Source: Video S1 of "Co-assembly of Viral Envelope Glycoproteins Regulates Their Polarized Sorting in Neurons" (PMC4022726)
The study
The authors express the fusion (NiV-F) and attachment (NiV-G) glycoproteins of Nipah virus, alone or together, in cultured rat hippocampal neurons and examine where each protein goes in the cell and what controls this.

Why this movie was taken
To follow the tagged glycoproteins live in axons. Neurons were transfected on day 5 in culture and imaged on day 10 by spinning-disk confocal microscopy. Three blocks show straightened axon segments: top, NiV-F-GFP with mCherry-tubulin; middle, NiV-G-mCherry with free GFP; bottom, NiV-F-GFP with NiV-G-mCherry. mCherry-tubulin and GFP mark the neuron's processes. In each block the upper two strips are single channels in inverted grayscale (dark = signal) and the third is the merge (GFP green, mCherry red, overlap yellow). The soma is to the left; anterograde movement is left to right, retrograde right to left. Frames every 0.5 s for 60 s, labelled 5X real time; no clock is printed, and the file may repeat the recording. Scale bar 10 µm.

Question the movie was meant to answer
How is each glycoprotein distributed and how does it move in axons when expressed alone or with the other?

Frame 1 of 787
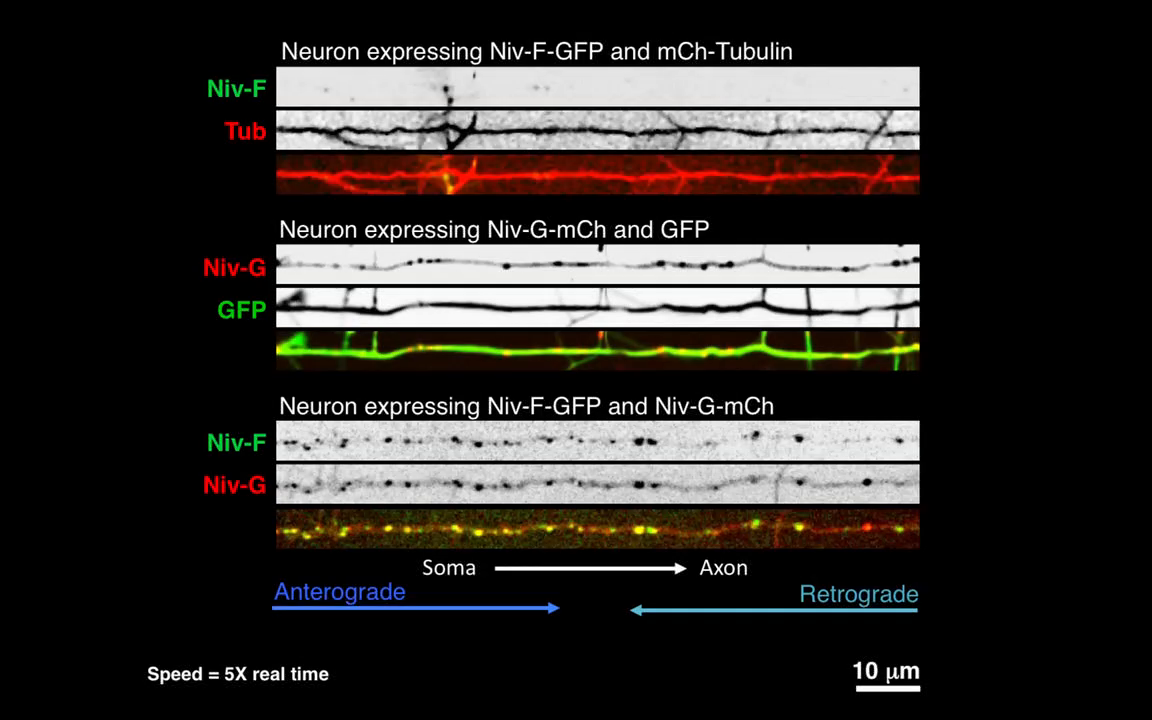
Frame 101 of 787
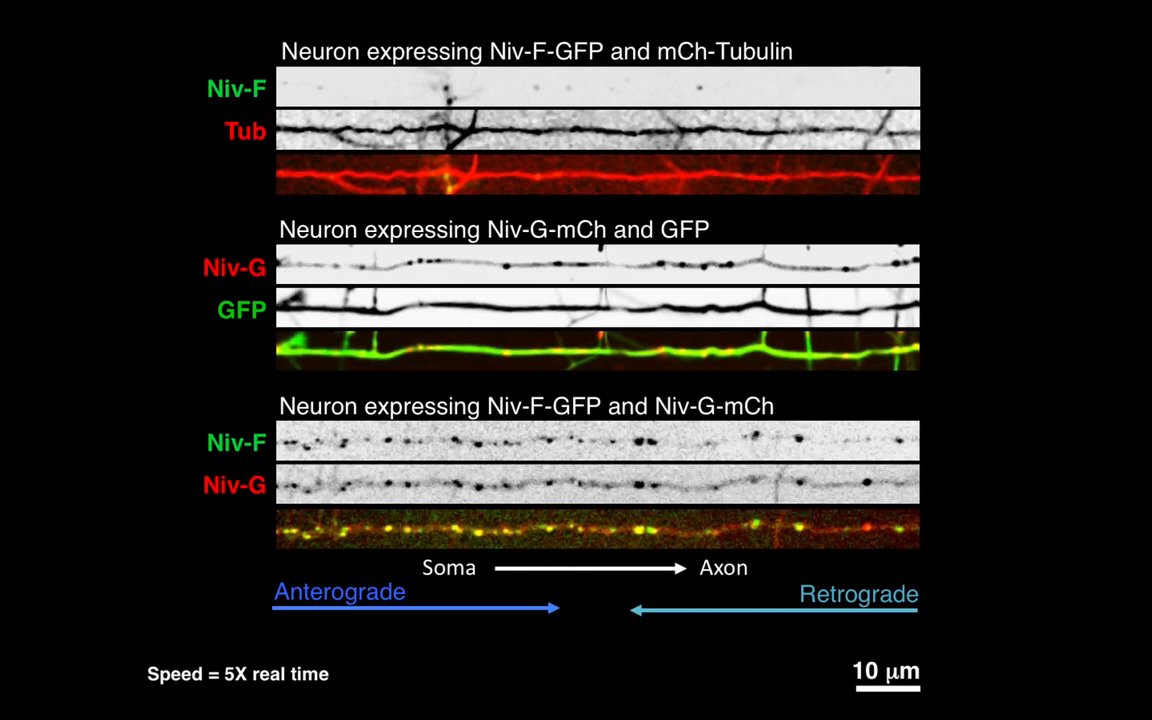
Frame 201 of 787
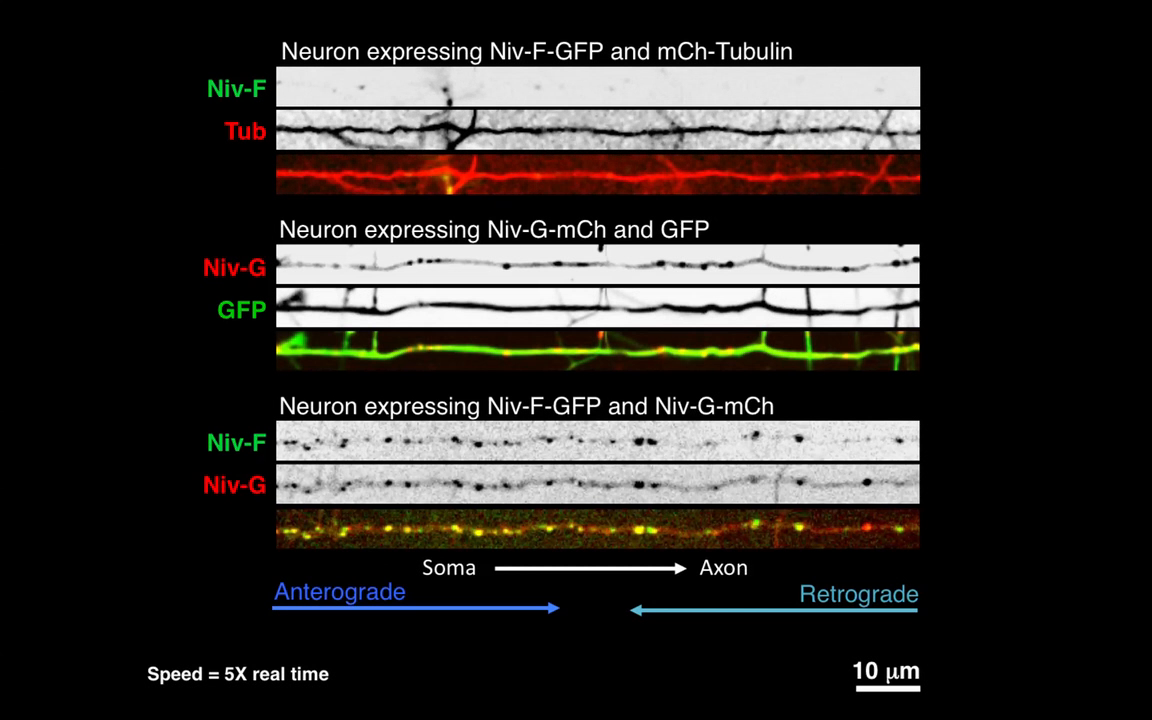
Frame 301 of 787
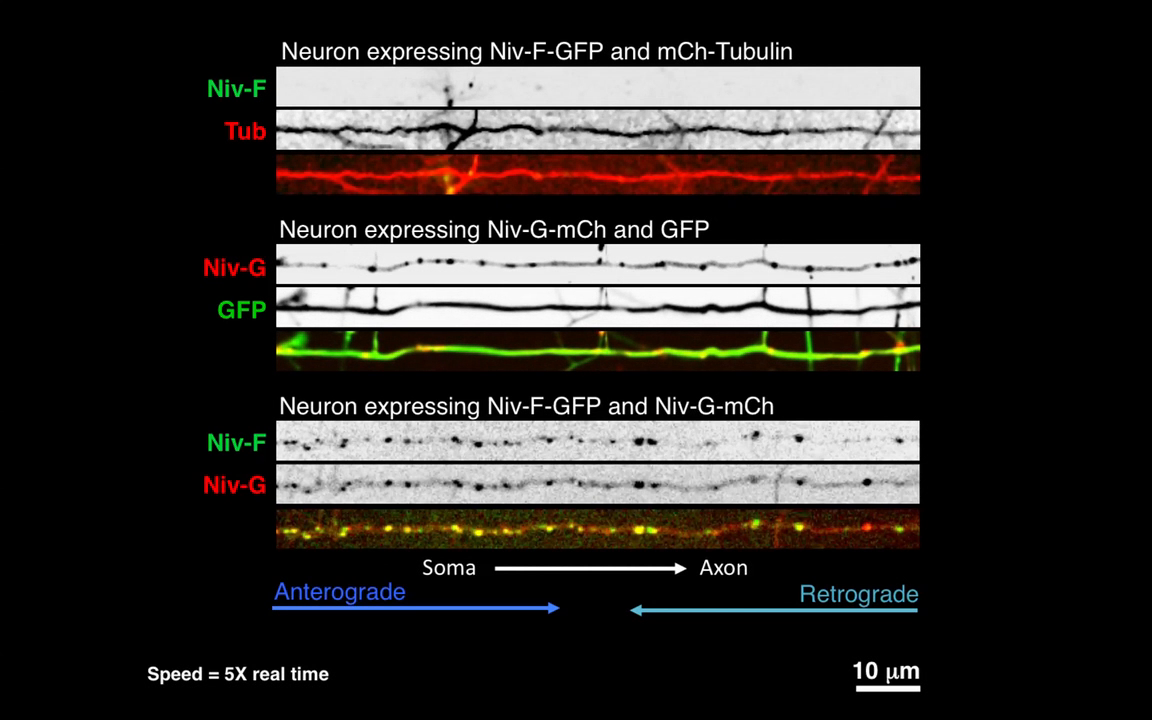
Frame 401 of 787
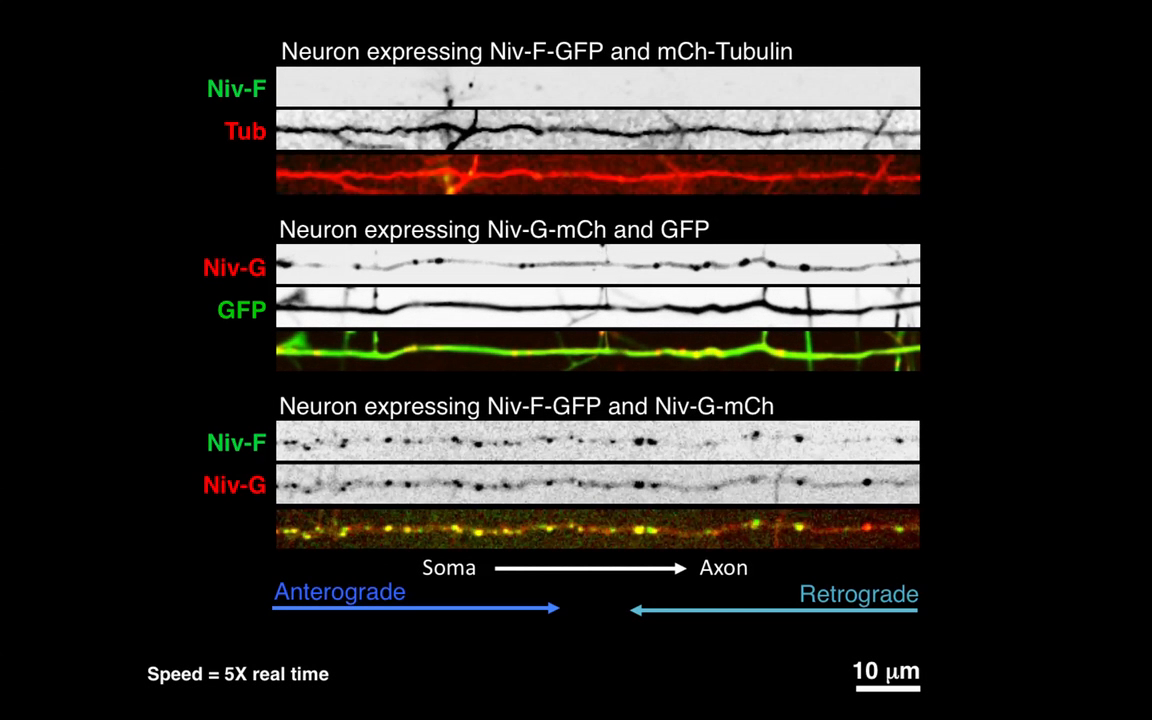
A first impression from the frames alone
Nearly absent NiV-F still feeds fast homeward carriers, with no matching fast outward carrier seen. Frames: two NiV-F carriers enter from the distal side and run some 50 µm or more toward the soma at about 2.5 and 3.5 µm/s, while no fast outward NiV-F run is seen. NiV-F must have reached distal axon somehow. Knowledge: NiV-F is endocytosed during its maturation. Inference: it may leave unaided in carriers too dim to see or by spread in the surface membrane, then become visible when concentrated in endosomes for return. Scarcity in the axon could therefore partly reflect efficient retrieval rather than failed entry alone.

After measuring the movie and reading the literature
Two bright homeward NiV-F carriers, outward ones dimmer
In the one axon filmed with the Nipah fusion protein alone, two bright carriers ran 98 and 62 µm toward the cell body, but faint, short outward runs were there too, and the authors' own bar chart already shows more homeward than outward carriers.

The retrieval idea is untested here: no endosome marker, surface label or endocytosis block was imaged live. The nearest test in the paper went mostly the other way. A dominant-negative AP-2 subunit left about three quarters of neurons with NiV-F still kept out of the axon, whereas the AP-1 mutant abolished polarity.

What is seen comes from one axon. Nipah fusion protein NiV-F, expressed alone, is scarce there. Both carriers the first reader named are real: one runs 98 µm toward the soma at about 2.6 µm/s, the other 62 µm at about 3.5 µm/s, both along the tubulin-marked axon. They are plain in the published kymograph, Fig 7A.

The claim that nothing runs outward fast fails. With contrast raised, faint runs go outward at 2-3 µm/s over 9-14 µm. Two can be followed by eye on a side process that may or may not be a branch; another lies on the main axon. Each is statistically weak alone. One brighter particle creeps outward with a burst at 1 µm/s. Counting all candidates at 1 µm/s or faster, I find about five homeward and six to eight outward, and only two of the five homeward runs are bright. In this axon the asymmetry is one of length and brightness, not number.

Single axons lean either way: the NiV-G axon in the same movie is homeward-heavy, and the co-expressing axon outward-heavy, although the authors find both near balance. Their counts over 20-22 axon measurements do show, for NiV-F alone, about 1.3 outward and 3.2 homeward carriers per 100 µm. So the imbalance is already plotted, though the text passages I read do not discuss it. Hand counting could exaggerate it, since dim outward runs are easily missed.

Known biology fits the pattern. Rab5 endosomes in hippocampal axons are biased to fast retrograde motion, and retrieval of escaped somatodendritic organelles is an established model at the initial segment. But the roughly tenfold rise in outward carriers with NiV-G points to failed entry as the main cause of scarcity.

My reading, about 50%: a small outward leak in dim carriers, with some returning in brighter, endosome-like carriers, secondary to exclusion at the soma. That the bright carriers are endosomes, and that the dim ones supply them, is inference. A useful follow-up would weigh cargo in each direction alongside an endosome marker. Interest is low: the directional counts are in the source figure and the explanation is ordinary.

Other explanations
1. Hand counting missed dim outward carriers, exaggerating the 2.5-fold imbalance. For: 6-8 outward candidates here against about 5 homeward; counts were made by hand from kymographs. Against equal cargo: brightness times distance is roughly tenfold greater homeward in this axon (arithmetic from checks, ignoring unseen particles). About 45%, overlapping with the reading above.
2. Sampling chance in one axon. For: G-alone leans homeward and the co-expressing axon outward, though both average near balance. Against: Fig 7D. About 15% for the whole effect; high for any ratio read from this clip.
3. The bright carriers are degradative (late endosomes, autophagosomes), not polarity retrieval. No marker; about 30%, overlapping.
4. Entry by spread in the surface membrane. No axonal haze stands out, but sensitivity was not tested; about 15%.
5. Another cell's process or wrong orientation. Soma side is the authors' label; two outward runs lie on a side process. About 5% for the bright pair.
6. Splice or display artefact. The top block plays once and both tracks are in Fig 7A. About 1%.

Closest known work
Nearest: PMC4022726 (opened), the source; same directional imbalance in Fig 7D, not interpreted. Left as new: only that short dim outward runs are measurable in the F-alone axon and that the longest, brightest runs are homeward, in 1 axon.
PMC4814528 (opened, review): escaped somatodendritic organelles can be retrieved to the soma at the axon initial segment by dynein or myosin. Same idea; here carriers come from beyond the initial segment.
PMC6385319 (opened): Rab5/APPL1 endosomes in hippocampal axons move both ways with a fast retrograde bias; fast or dim objects are easily missed. Same bias; marker rather than viral cargo.
PMC9894587 (opened): released transferrin receptor gives 0.7-1.5 axonal vesicles per kymograph against about 6 in dendrites. Same scarcity; no homeward bias in passages read.
PMC5427517 (abstract only): retrograde endosome flux in hippocampal axons.

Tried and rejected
Kymographs in checks used wrong strip rows; redone in a check. The first line scan was saturated (thresholds equal to the clip value), so its null result was discarded and replaced with slow motion removed. Carrier 2 brightness in a check was low because of a narrow search window; redone in a check. A check made the dim outward runs look clear of their null; the broader null in a check did not (p 0.05-0.25 for most), and a check is the one relied on. The tubulin-ridge lookup failed in a check (all zero); positions were judged from its projections. A turnaround of the outward run ending near frame 187 into carrier 2 (frame 191) was not accepted: brightness differs about fourfold and the join is at the field edge.

